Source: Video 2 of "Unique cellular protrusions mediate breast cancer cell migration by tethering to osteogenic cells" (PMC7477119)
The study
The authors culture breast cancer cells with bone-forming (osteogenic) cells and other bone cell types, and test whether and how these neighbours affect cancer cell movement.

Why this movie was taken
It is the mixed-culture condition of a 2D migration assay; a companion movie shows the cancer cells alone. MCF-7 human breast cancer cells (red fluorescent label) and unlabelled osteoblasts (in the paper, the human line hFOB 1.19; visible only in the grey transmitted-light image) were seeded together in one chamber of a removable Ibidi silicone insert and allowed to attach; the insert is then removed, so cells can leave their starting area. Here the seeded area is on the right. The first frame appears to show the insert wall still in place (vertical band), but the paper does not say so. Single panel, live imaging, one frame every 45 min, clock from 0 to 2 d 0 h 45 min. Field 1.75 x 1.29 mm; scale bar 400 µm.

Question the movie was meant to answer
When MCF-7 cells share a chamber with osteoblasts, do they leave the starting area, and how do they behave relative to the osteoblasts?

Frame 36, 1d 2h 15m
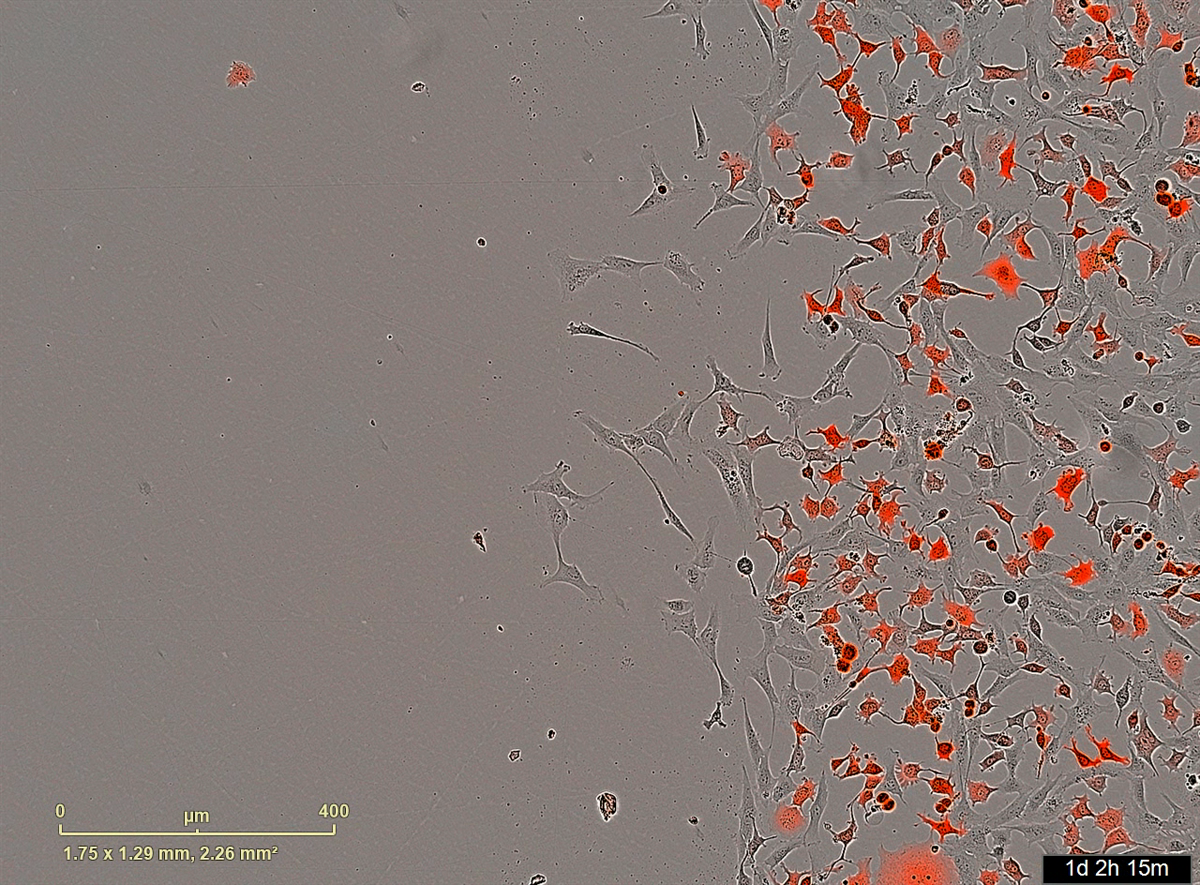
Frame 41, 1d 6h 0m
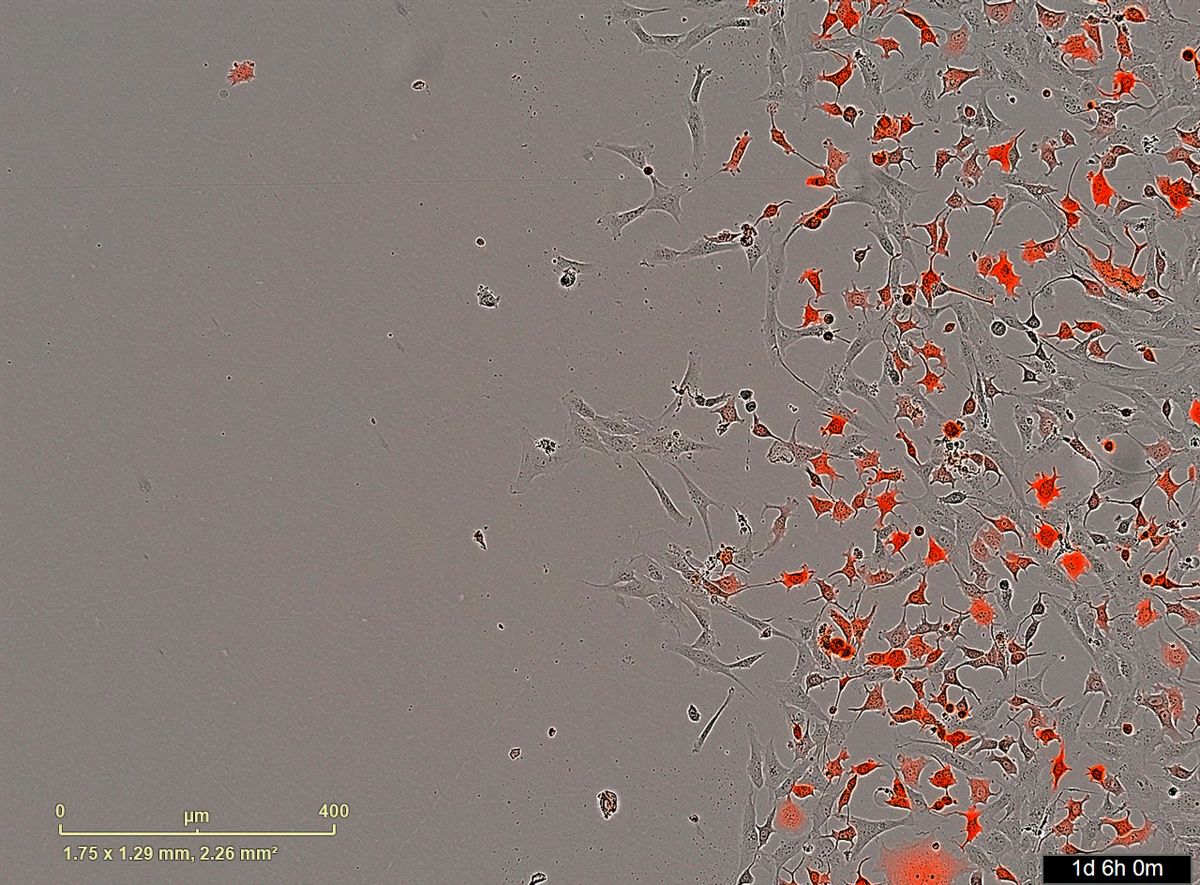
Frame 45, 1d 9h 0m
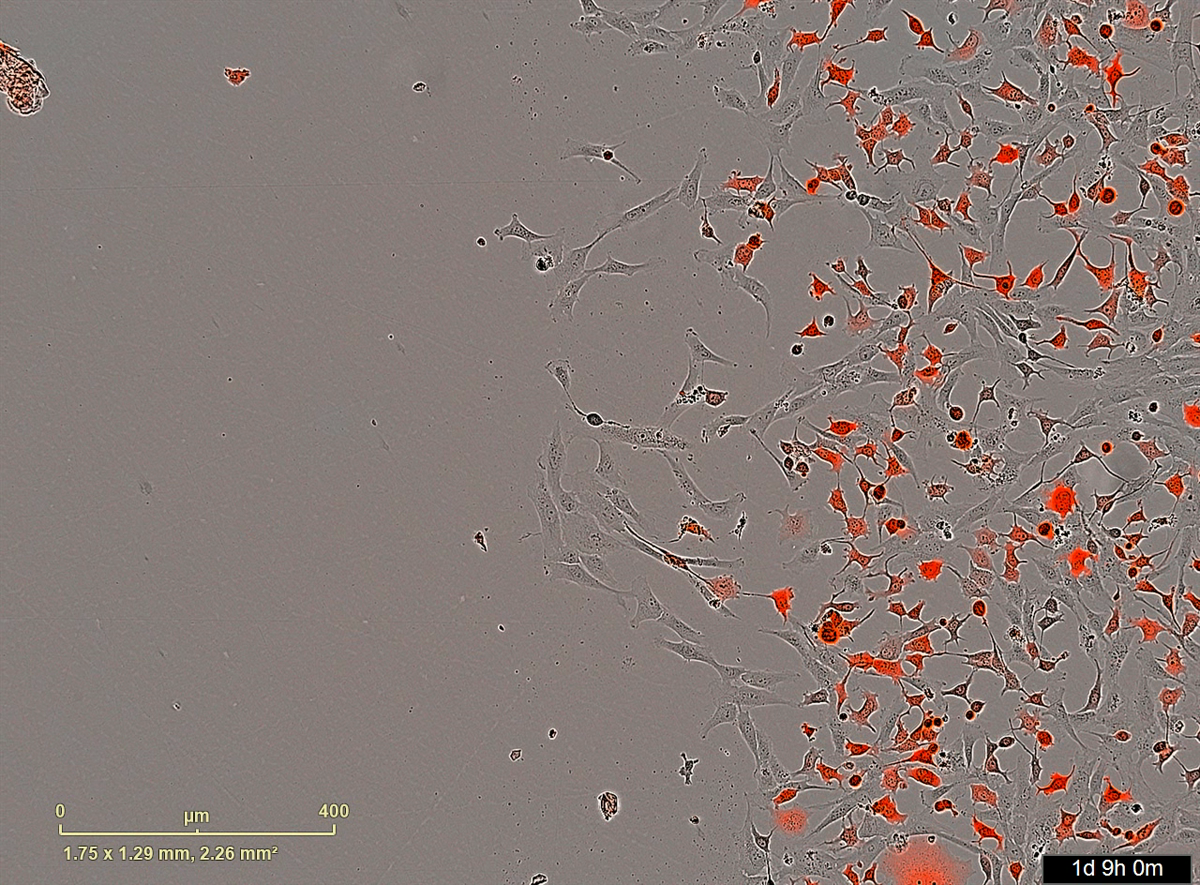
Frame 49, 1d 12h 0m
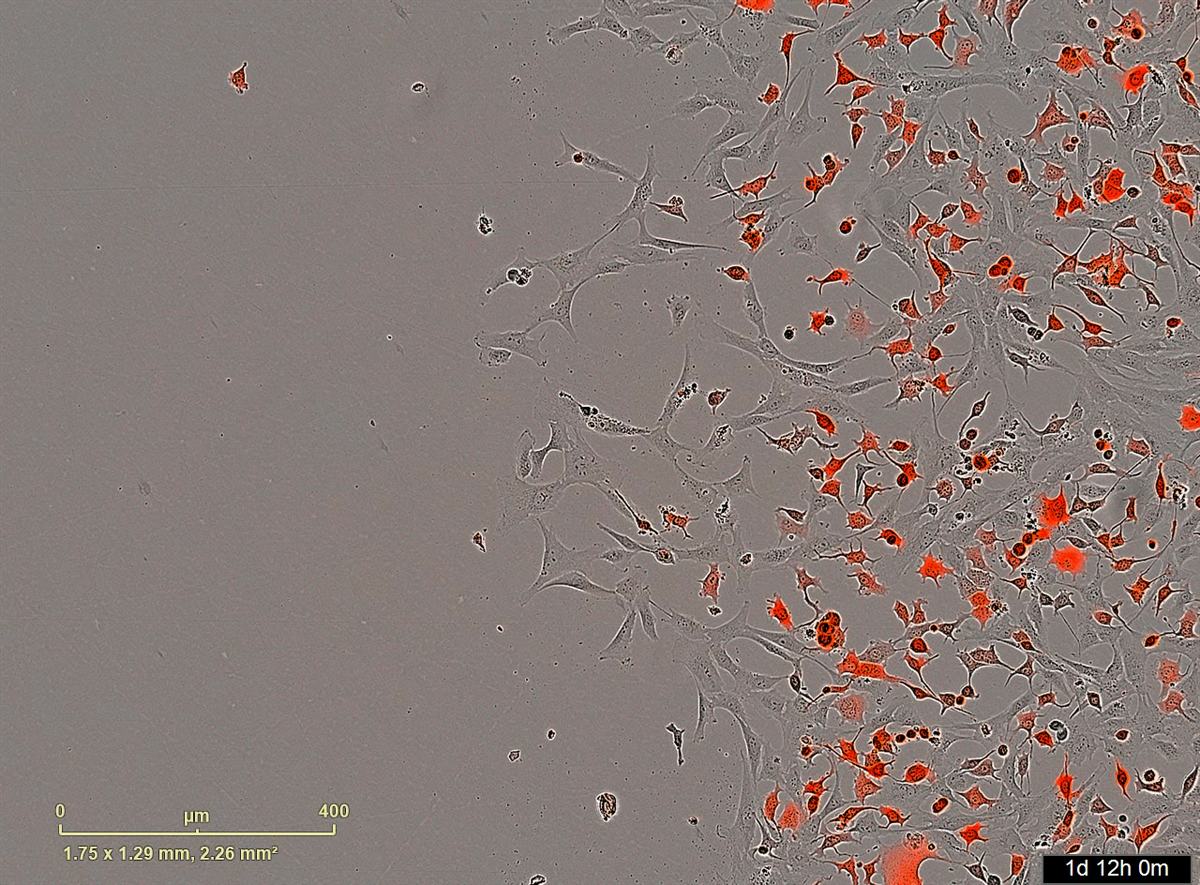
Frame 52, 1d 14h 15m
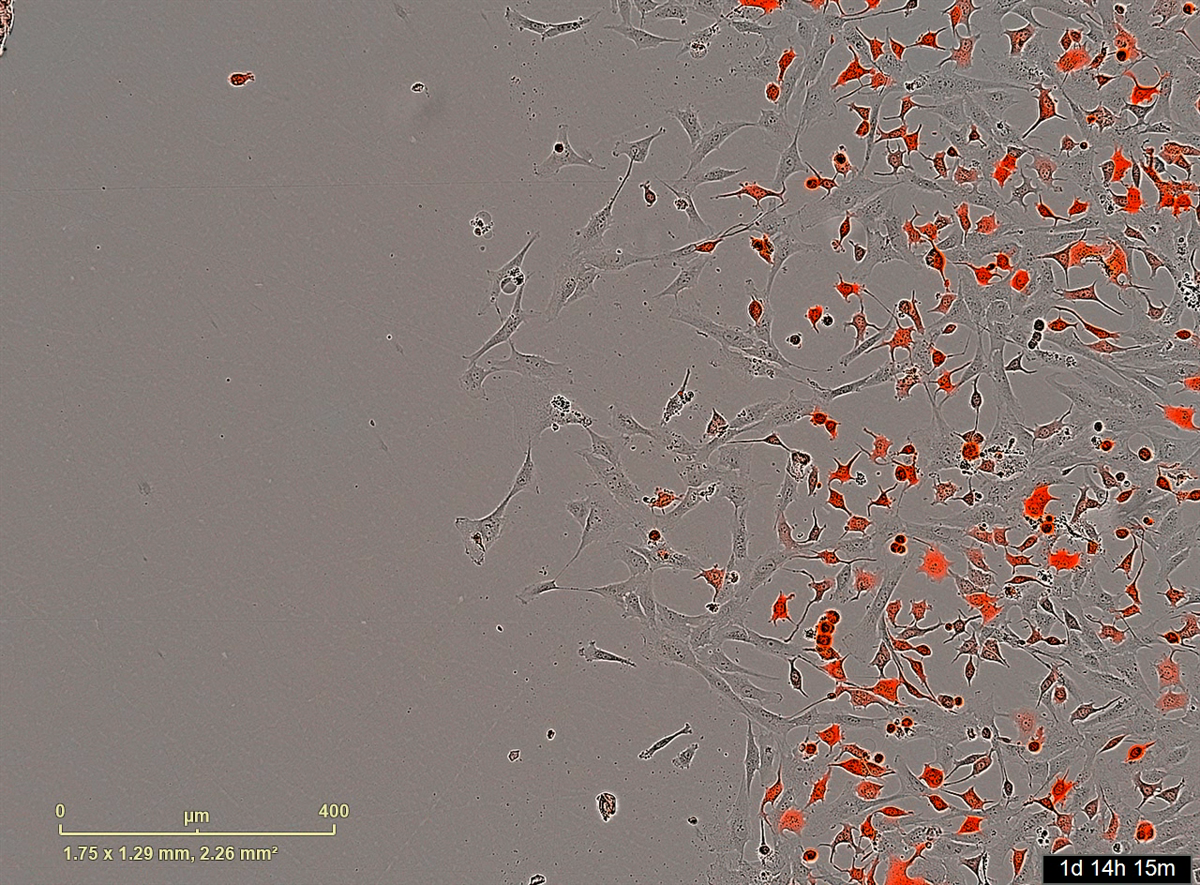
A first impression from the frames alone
A departing osteoblast appears to tow an MCF-7 cell by a thin process that lengthens, shortens and pulls the body outward. Seen: a labelled process grows along an osteoblast to about 110 µm, then shortens to about 65 µm while the cell body moves outward. A bridge to the labelled cell behind breaks, and that cell stays. The towed cell rounds once the process is gone. The order of extension, body movement and release suggests tension transmitted across a contact between the two cell types. The background does not explain how a poorly motile cancer cell would leave this way. Active protrusion along the osteoblast by the MCF-7 cell remains possible.

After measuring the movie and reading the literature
Published tethering event, but the cell drifts back
One breast cancer cell grows a long thin arm along a departing bone-forming cell, moves outward as the arm shortens, rounds up and then drifts back; the paper already describes this tethering, and an arrow in its supplementary figure appears to mark this very event.

What cannot be shown comes first. Whether tension crossed the contact is untested: no cutting, no force readout, unlabelled osteoblasts and 45-minute frames. The one population test I could run, outward displacement with and without osteoblasts, found no difference. The account below is one event in one cell.

The event itself is real. An MCF-7 cell at the front of the mixed culture, with two labelled cells behind it, extends a thin process along an osteoblast. From the body centre it is about 65 µm at frame 43, about 110-130 µm at frames 44-48, 69 µm at frame 49 and gone at frame 50. Between frames 41 and 50 the body moves 89 µm outward and 92 µm upward. The bridge to the cell behind is lost between frames 48 and 49, that cell stays, and the mover is round by frame 50. Jitter is too small to matter.

Several measurements go against the reader's towing account. The distal process has no detectable label, so ownership rests on continuity with the body. While the process shortens, the osteoblast nucleus hardly moves and the tip comes back as the body advances. The cell then drifts back to 12 µm net outward by frame 59, although still 76 µm upward. Equally large outward moves were as rare, and no rarer, in MCF-7 alone. An osteoblast may have drawn the process out earlier; the last step looks more like shortening or recoil. Active extension and contraction by the cancer cell fits nearly as well.

In the other co-culture movies, long processes or stretching at contacts appear in 4 of 4 by eye. Body displacement and rounding follow in 2 of 4, Videos 4 and 5; in Video 3 the process regresses and the body stays; Video 6 is unresolved.

The phenomenon is the paper's subject. It calls it migration-by-tethering, describing protrusions that elongate as osteoblasts leave and then regress or lead to abrupt co-migration. The 34 h panel of Supplementary Fig. 1b shows this movie, with an arrow on this process. It also tests junctions and cofilin. Figs 3-5 and Supplementary Figs 2-5 were read as legends, not viewed.

What is left is small: this cell's return, and a static red granular body that stays with an unlabelled cell. Both are single instances. Faster imaging with both cell types labelled, and cutting the process, would decide between pulling and active protrusion.

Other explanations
1. MCF-7 extends its own process along the osteoblast and contracts it (about 30%). For: tip retreats and body advances with a nearly still osteoblast; similar displacement tails without osteoblasts. Against: in Video 3 the process lengthens as the osteoblast leaves. Not separable at 45 min.
2. Rounding or detachment releases the cell, and part of the movement is drift. For: cell is round at f50-58, moves while round and re-spreads; no division seen. Against: most of the outward move precedes full rounding. May coexist with either reading.
3. The distal process belongs to an osteoblast (about 10%). For: no distal red. Against: continuous with the labelled body and shortens towards it.
4. Drift or duplicated frames: rejected.

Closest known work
Nearest: PMC7477119 (opened; source), same phenomenon, same movie and apparently the same cell, with junction and cofilin inhibition. Left over: only the details of this one event (return, timing of shortening, static red body).
PMC3519494 (opened, passages): MCF-7 migration velocity rises with normal or cancer-associated fibroblasts; no tether in passages read.
PMC9688235 (opened, passages): MCF-7 with marrow stromal cells; no towing in passages read.
PMC6695441 (opened, passages): non-professional phagocytosis by normal tissue cells; relevant only to the red body; no osteoblast match in passages read.
PMC3296689 (abstract only): MCF-7 and fibroblast adhesion. The paper's ref. 8 (fibroblast-led migration through N-/E-cadherin) was not opened.

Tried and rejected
Drift, duplicate or spliced frames: negligible. Red-label test of process ownership: inconclusive, since the positive control (known MCF-7 bridges) was detected only sometimes. Osteoblast dependence by whole-field tracking: no difference. Outward 99th percentile 62 µm with and 63 without osteoblasts per 6.75 h; total 81 and 88; moves of 89 µm or more outward about 0.04% and 0.06%; blobs beyond the start line 14 and 18 late. Blob linking is crude, density, brightness and frame interval differ, so it neither supports nor refutes the paper's counts. Literature on osteoblasts engulfing breast cancer cells: no direct match.

